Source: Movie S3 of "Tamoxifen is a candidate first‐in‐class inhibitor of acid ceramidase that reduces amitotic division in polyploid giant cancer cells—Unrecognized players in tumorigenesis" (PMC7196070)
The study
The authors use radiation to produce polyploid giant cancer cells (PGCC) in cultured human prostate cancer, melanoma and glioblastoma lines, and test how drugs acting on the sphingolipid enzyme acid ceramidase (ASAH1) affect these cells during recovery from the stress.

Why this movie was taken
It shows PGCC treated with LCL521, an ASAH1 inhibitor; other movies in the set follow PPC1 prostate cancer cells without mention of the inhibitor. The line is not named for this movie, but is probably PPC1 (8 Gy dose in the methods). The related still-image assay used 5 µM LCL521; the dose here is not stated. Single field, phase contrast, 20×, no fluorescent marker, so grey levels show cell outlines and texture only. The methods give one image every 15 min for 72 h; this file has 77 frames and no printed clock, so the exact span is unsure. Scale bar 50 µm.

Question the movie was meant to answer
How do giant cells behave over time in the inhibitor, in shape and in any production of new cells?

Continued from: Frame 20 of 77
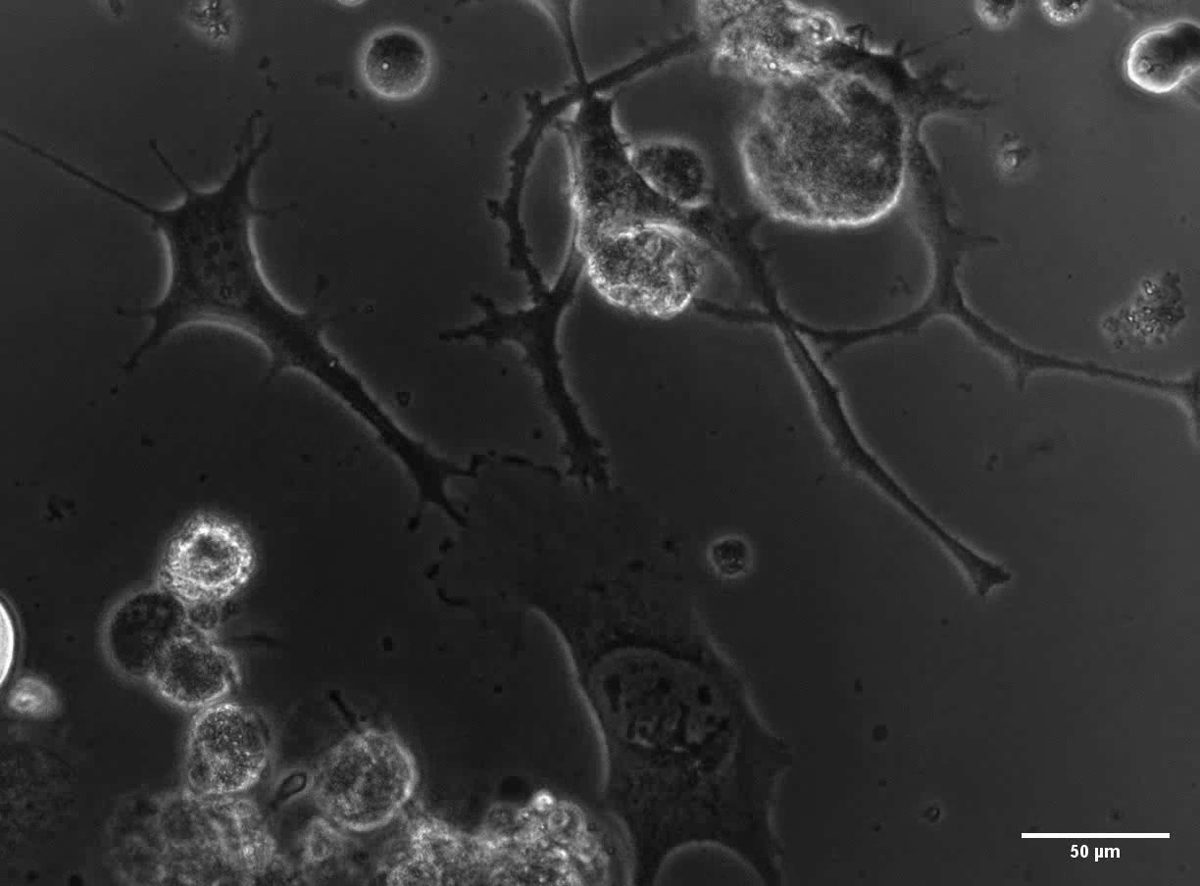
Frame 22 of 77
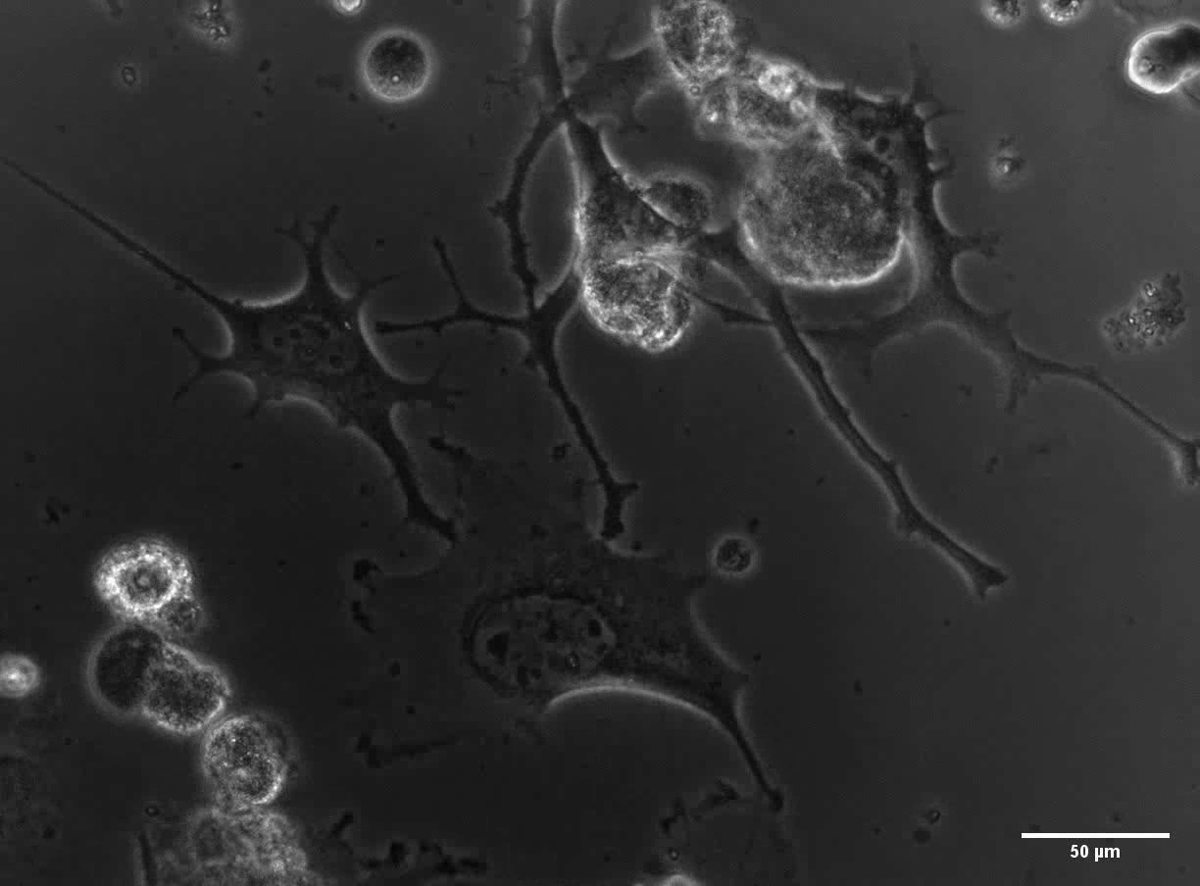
The flat giant turns away from its departing neighbour and crawls as one polarised cell. Its nucleus travels about 45 µm toward the rounded cells, still whole with its dense bodies, while a thin sheet with dark, probably ruffling edges spreads ahead. Its rear tightens into a concave arc and a pointed tail, so protrusion and rear contraction look coordinated. The presumed tail fragment barely moves as the giant passes, further evidence against engulfment.

The upper-left giant shifts its body a similar distance along its arm, whose tip stays near the flat giant. It probably pulls itself toward that anchored tip; its rear thread lengthens and new spikes sprout. The branched process from the cluster extends toward both giants.

The vesicle-rich mass and its sphere largely leave the field, so their disappearance is not death. The blebbed cell moves about 20 µm with small bodies still attached, favouring blebs or stuck debris over independent progeny. No division is visible.

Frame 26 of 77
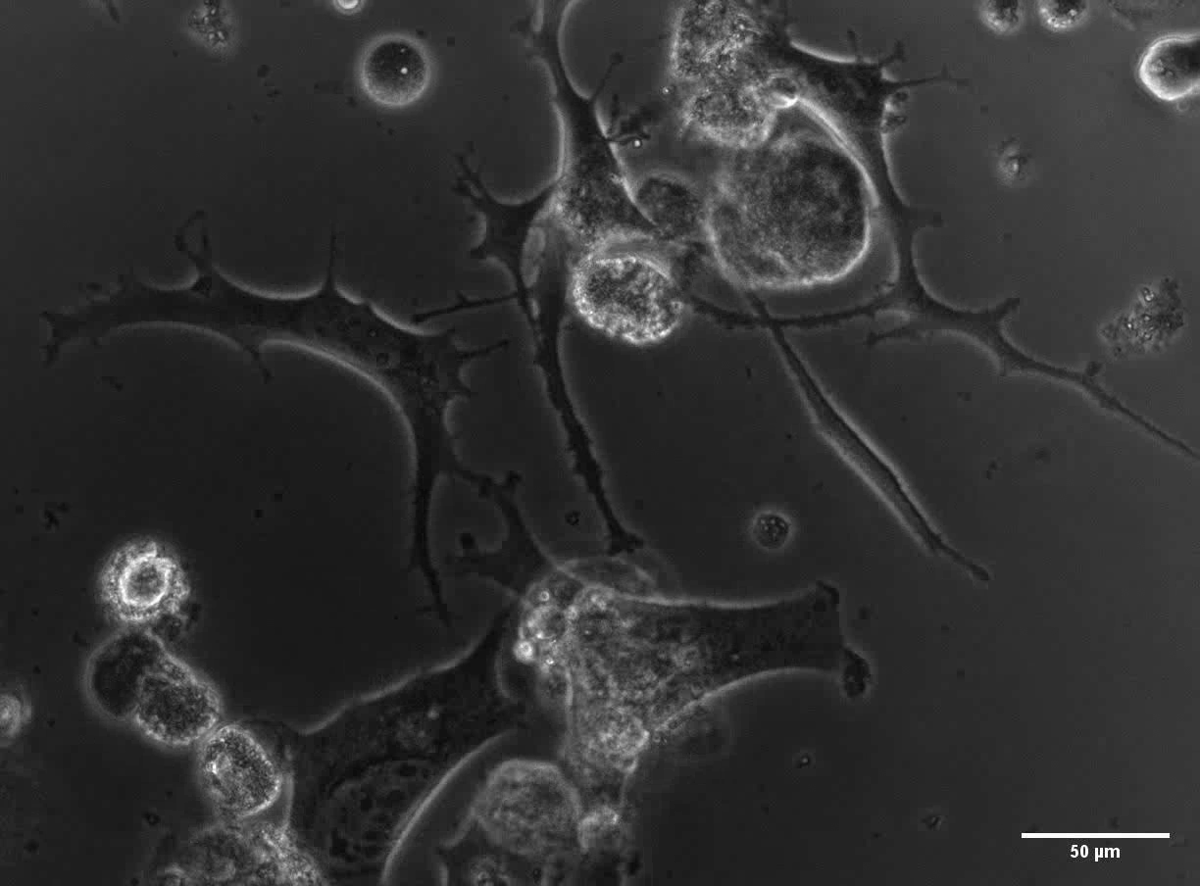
A vesicle-rich giant crawls back into the field behind a broad, ruffled lamella, so a heavily granular cell can still move actively. It is probably the one that just left, with its sphere trailing. By frame 26 its front has collapsed into narrower arms, one ending near the flat giant's abandoned ground, as spreading gives way to contraction. The vesicles might reflect lysosomal or lipid storage, but nothing here ties them to ASAH1 inhibition.

The flat giant retreats about 80 µm with its large nucleus whole, reaching the rounded cells. Its edge overlaps the newcomer again, so their separation at frame 19 was temporary.

The upper-left giant loses its long rear thread by frame 24, then extends that side again about 45 µm, making a curved spindle. Its rear therefore becomes protrusive, rather than staying a passive tail. Its opposite arm thins while touching the flat giant, then loses contact as that cell withdraws.

The blebbed cell stays rounded, and no division is visible.

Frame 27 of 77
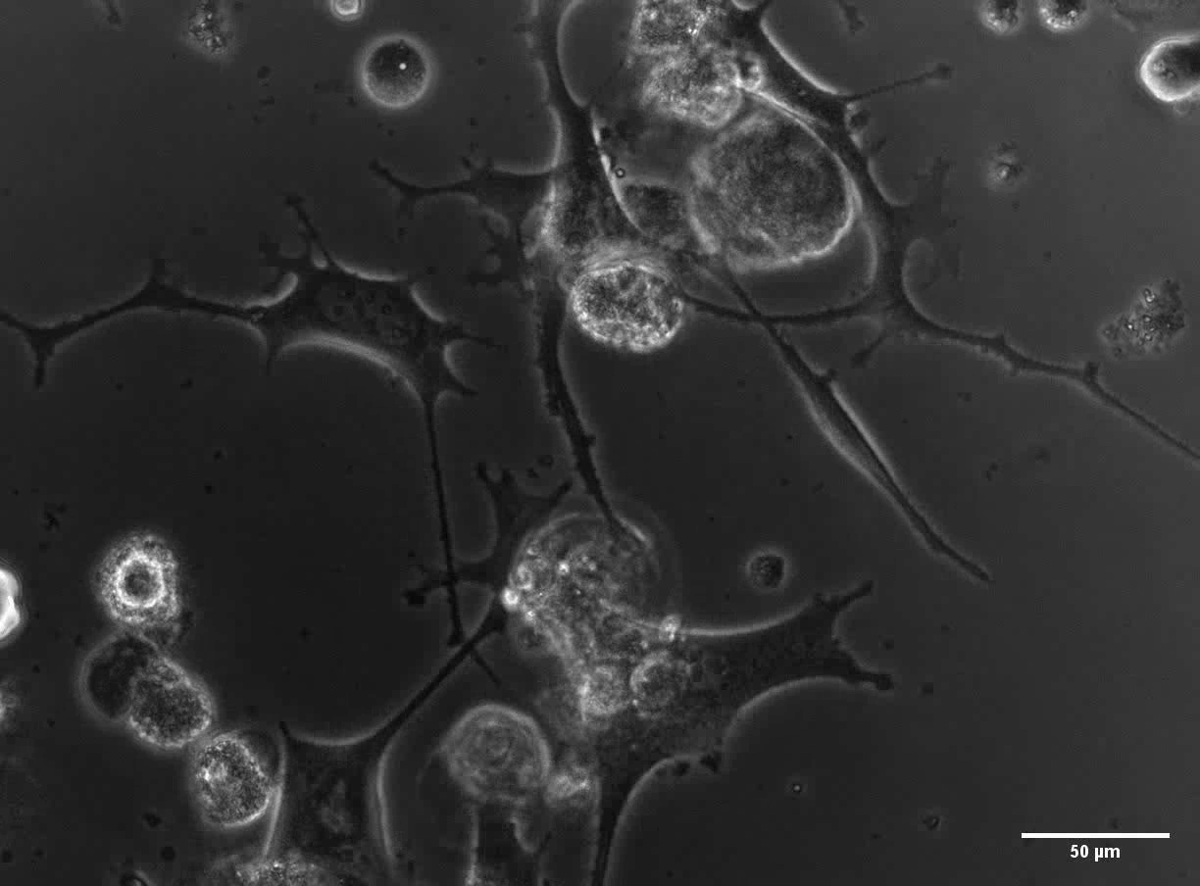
The flat giant pulls its body away faster than its front lets go. The broad sheet that joined them is drawn within one frame into a strand about 60 µm long, leading to a spiky patch still anchored beside the vesicle-rich giant. This resembles the stretching before the presumed tail snap at frame 8, but the strand is still intact. Its nucleus is no longer clearly visible, probably because it moved out of the field with the body.

The upper-left giant gathers its cytoplasm around its nucleus, with the dense bodies visible again, while both arms lengthen and thin. One now crosses the flat giant's strand, so they overlap again; adhesion is unproven.

The vesicle-rich giant swells a smooth, dome-like edge against the cluster's process, perhaps a large bleb or a lifted lamella. Its blunt arm forks and a new arm appears, so it is still protruding actively. Its sphere shifts about 20 µm without dividing, and the blebbed cell stays rounded.

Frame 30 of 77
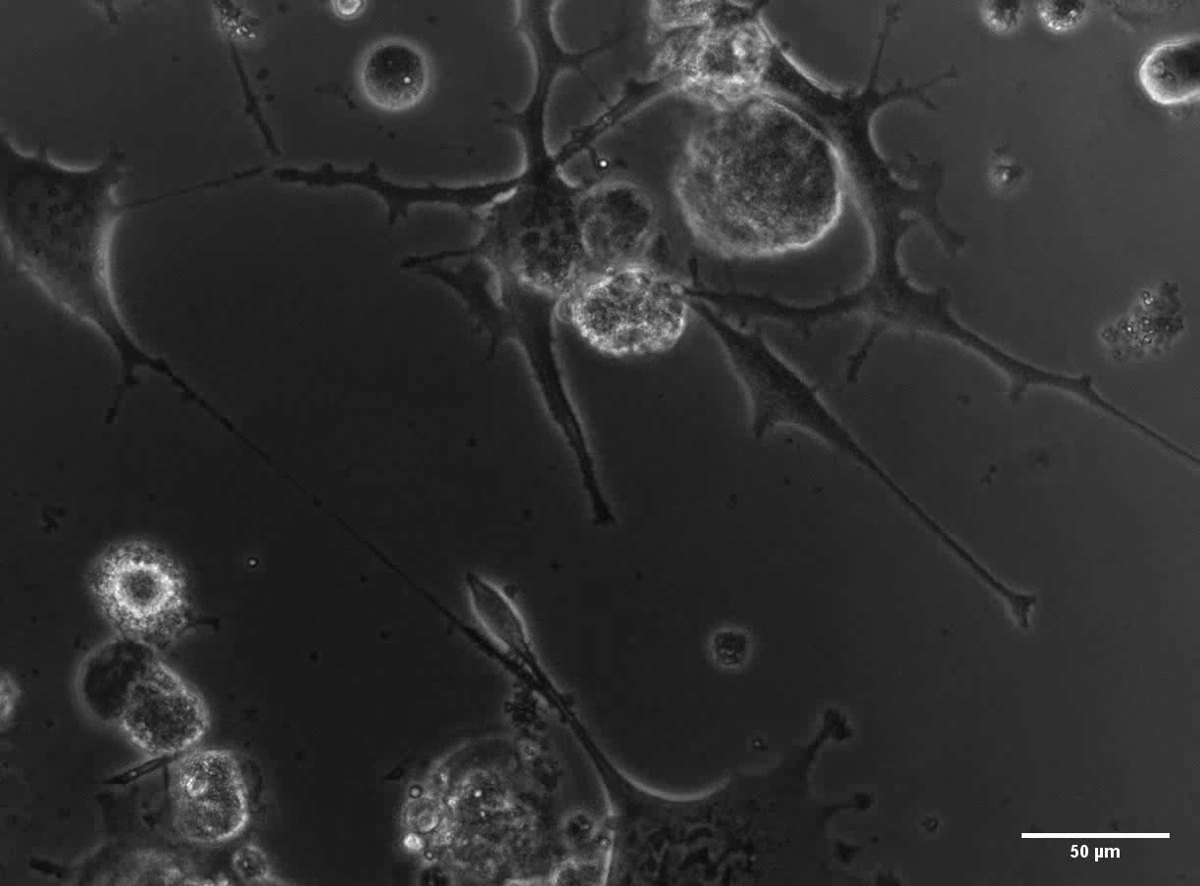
The upper-left giant leaves in one fast, polarised run, while its far adhesion holds. Its body moves about 110 µm along its leading arm, which fills and broadens, and the opposite arm is drawn from about 85 to 170 µm. Rear release therefore again lags behind crawling, though the thread has not snapped; the nucleus and dense bodies travel intact.

The flat giant's strand is gone by frame 28, leaving only a short stub. The spiky patch stays joined to the neighbour and later narrows into its arm, so my assignment of that patch to the flat giant was probably wrong. The vesicle-rich mass then slides about 55 µm away by frame 30, uncovering a flat cell with a dense-bodied nucleus. My single "vesicle-rich giant" was therefore probably two overlapping cells, with the lamella perhaps belonging to the flat one.

A cluster giant extends an arm about 35 µm toward the departing giant's new thin process, where a third process arrives from above; adhesion is unproven. No division is visible.

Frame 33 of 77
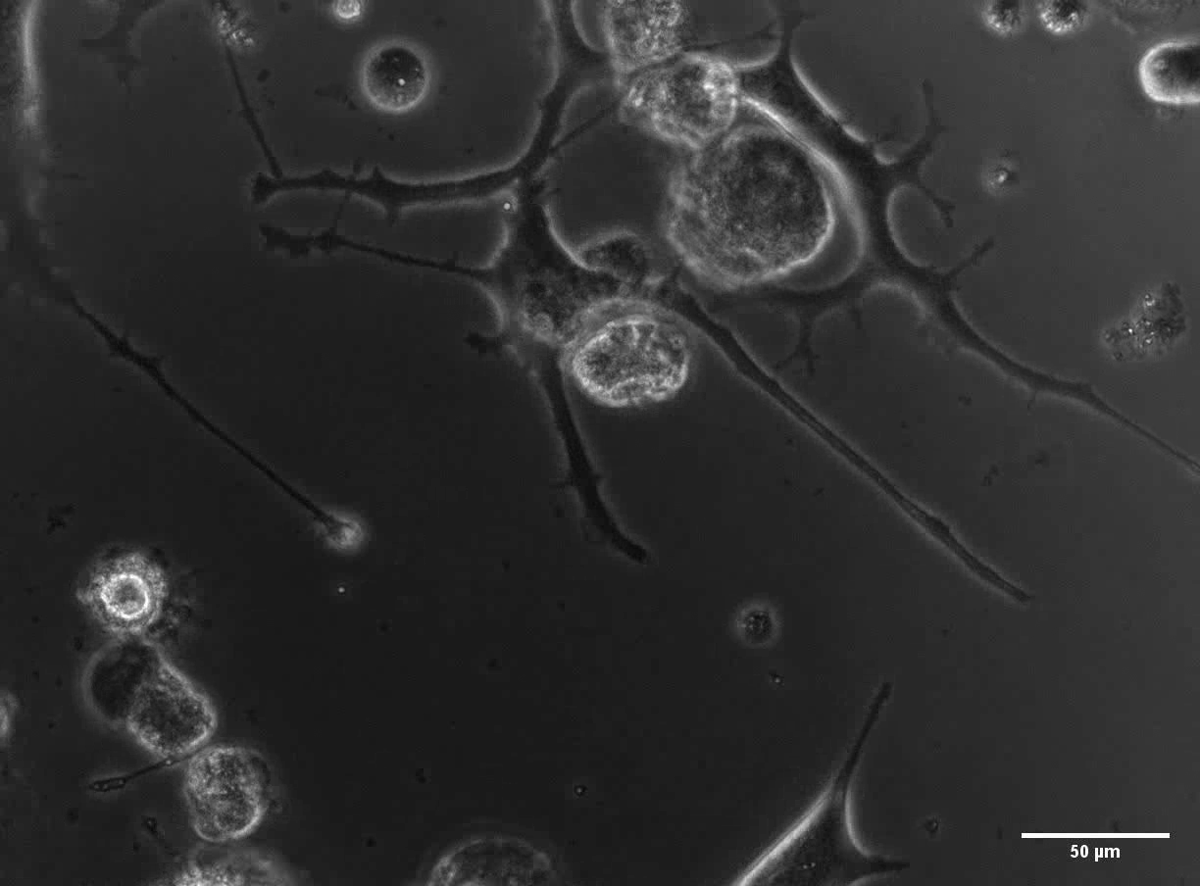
The upper-left giant finally frees its rear, and most of that release happens in a single step. The thread thickens at frame 31 and is still extended at frame 32, with its body nearly out of the field. By frame 33 its far end has recoiled about 105 µm and carries a rounded, bright knob. No obvious stump remains where it was held, so its adhesion probably failed and stored tension pulled it in, unlike the presumed snap at frame 8.

The flat cell also withdraws its arm between frames 31 and 32, then narrows and slides away. The small attached bodies go out of view with it, so their loss is not death.

In the cluster, the elongated cell's broad middle drains into a slender process within one frame while its far tip holds, suggesting cytoplasm shifts toward the cluster. The giant with dense nuclear bodies extends a new arm about 50 µm. The blebbed sphere gains internal folds and the large rounded body stays whole; neither divides.

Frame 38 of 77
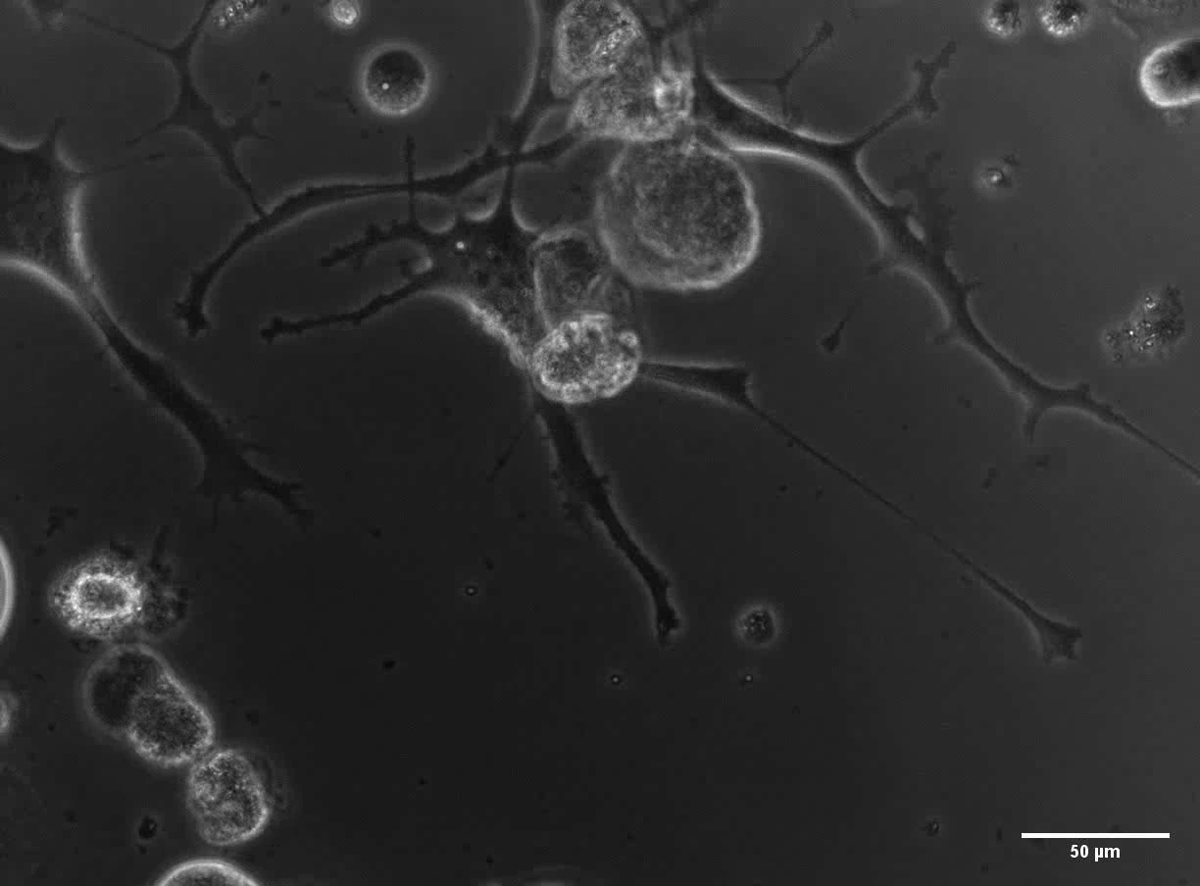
The upper-left giant re-uses its released rear as a new front. The recoiled knob re-spreads by frame 34, the process shortens by about 55 µm, and the body re-enters with an intact, dense-bodied nucleus. From frame 36 it re-advances on a branched tip, so my "frees its rear" was a temporary detachment before reversal.

The elongated cell continues moving cytoplasm toward the cluster. A bulge travels up its process and collects as a wedge beside the blebbed sphere, leaving a thin thread whose anchored tip edges outward. The neighbouring giant narrows away from the large rounded body, leaving a small knob on a nearly spent thread, perhaps another tail about to snap.

A body about 25 by 35 µm becomes exposed beside the sphere. It was partly visible at frame 33, and retreating cytoplasm probably uncovered it; progeny is possible but no division is seen. The large body moves about 25 µm, whole. The detached blebbed cell now has a wider granular fringe, favouring degeneration, though re-spreading is possible.

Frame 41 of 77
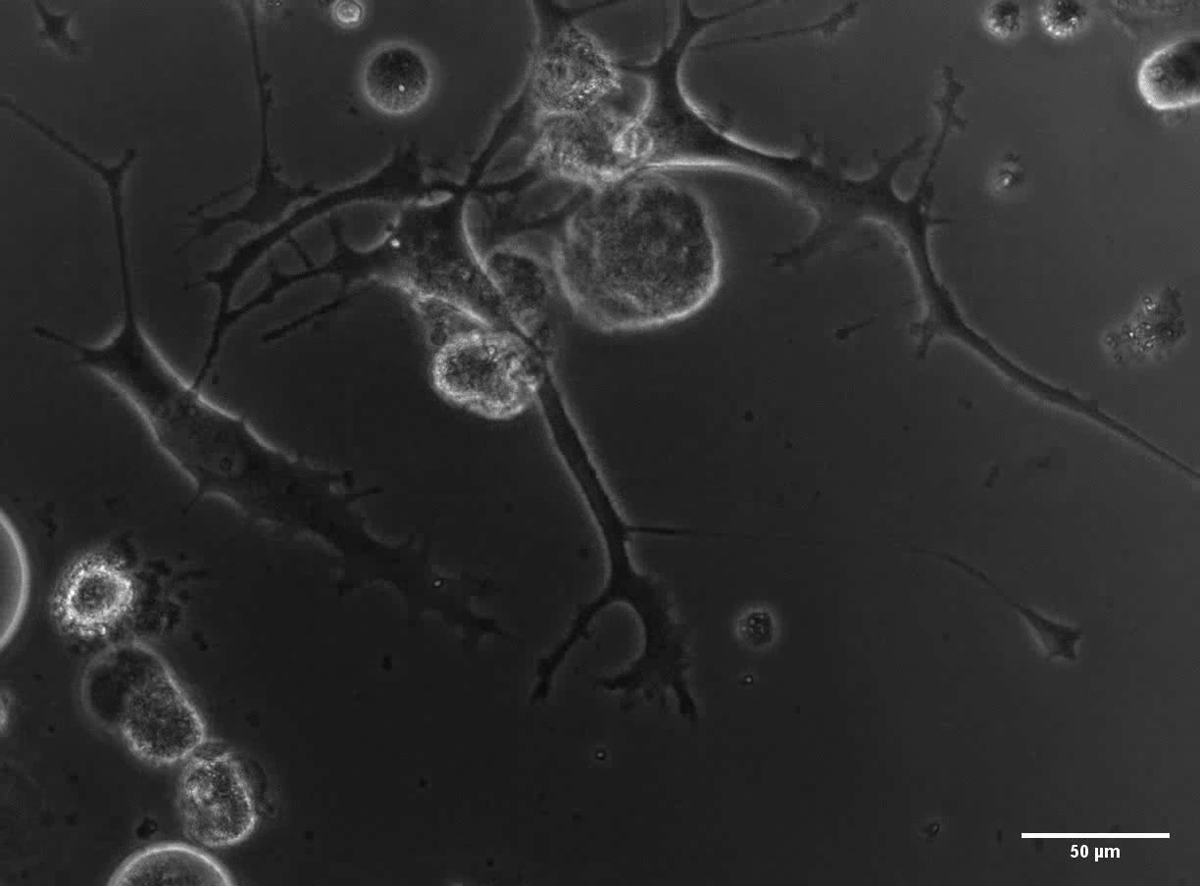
The upper-left giant commits its newly chosen front to a fast run. Its tip advances about 80 µm from frame 38, and between frames 39 and 41 its nucleus follows by roughly 75 µm, intact with its dense bodies. Its rear is again drawn into a thin thread, and an arm from the cluster overlaps its flank as it passes.

In the cluster, cytoplasm is redistributed from a failing branch to a growing one. By frame 40 the wedge beside the blebbed sphere merges into the lower process, which forks and spreads a lamella-like front. Their junction slides outward, while the long thread fades and curves, probably thinning to breakage; its anchored tip may soon be stranded. This suggests that my "elongated cell" is an arm of the giant with dense nuclear bodies, whose cytoplasm now appears continuous with the process.

The blebbed sphere shifts about 30 µm and the large rounded body about 20 µm, both whole, probably carried by the moving giant. No division is visible.

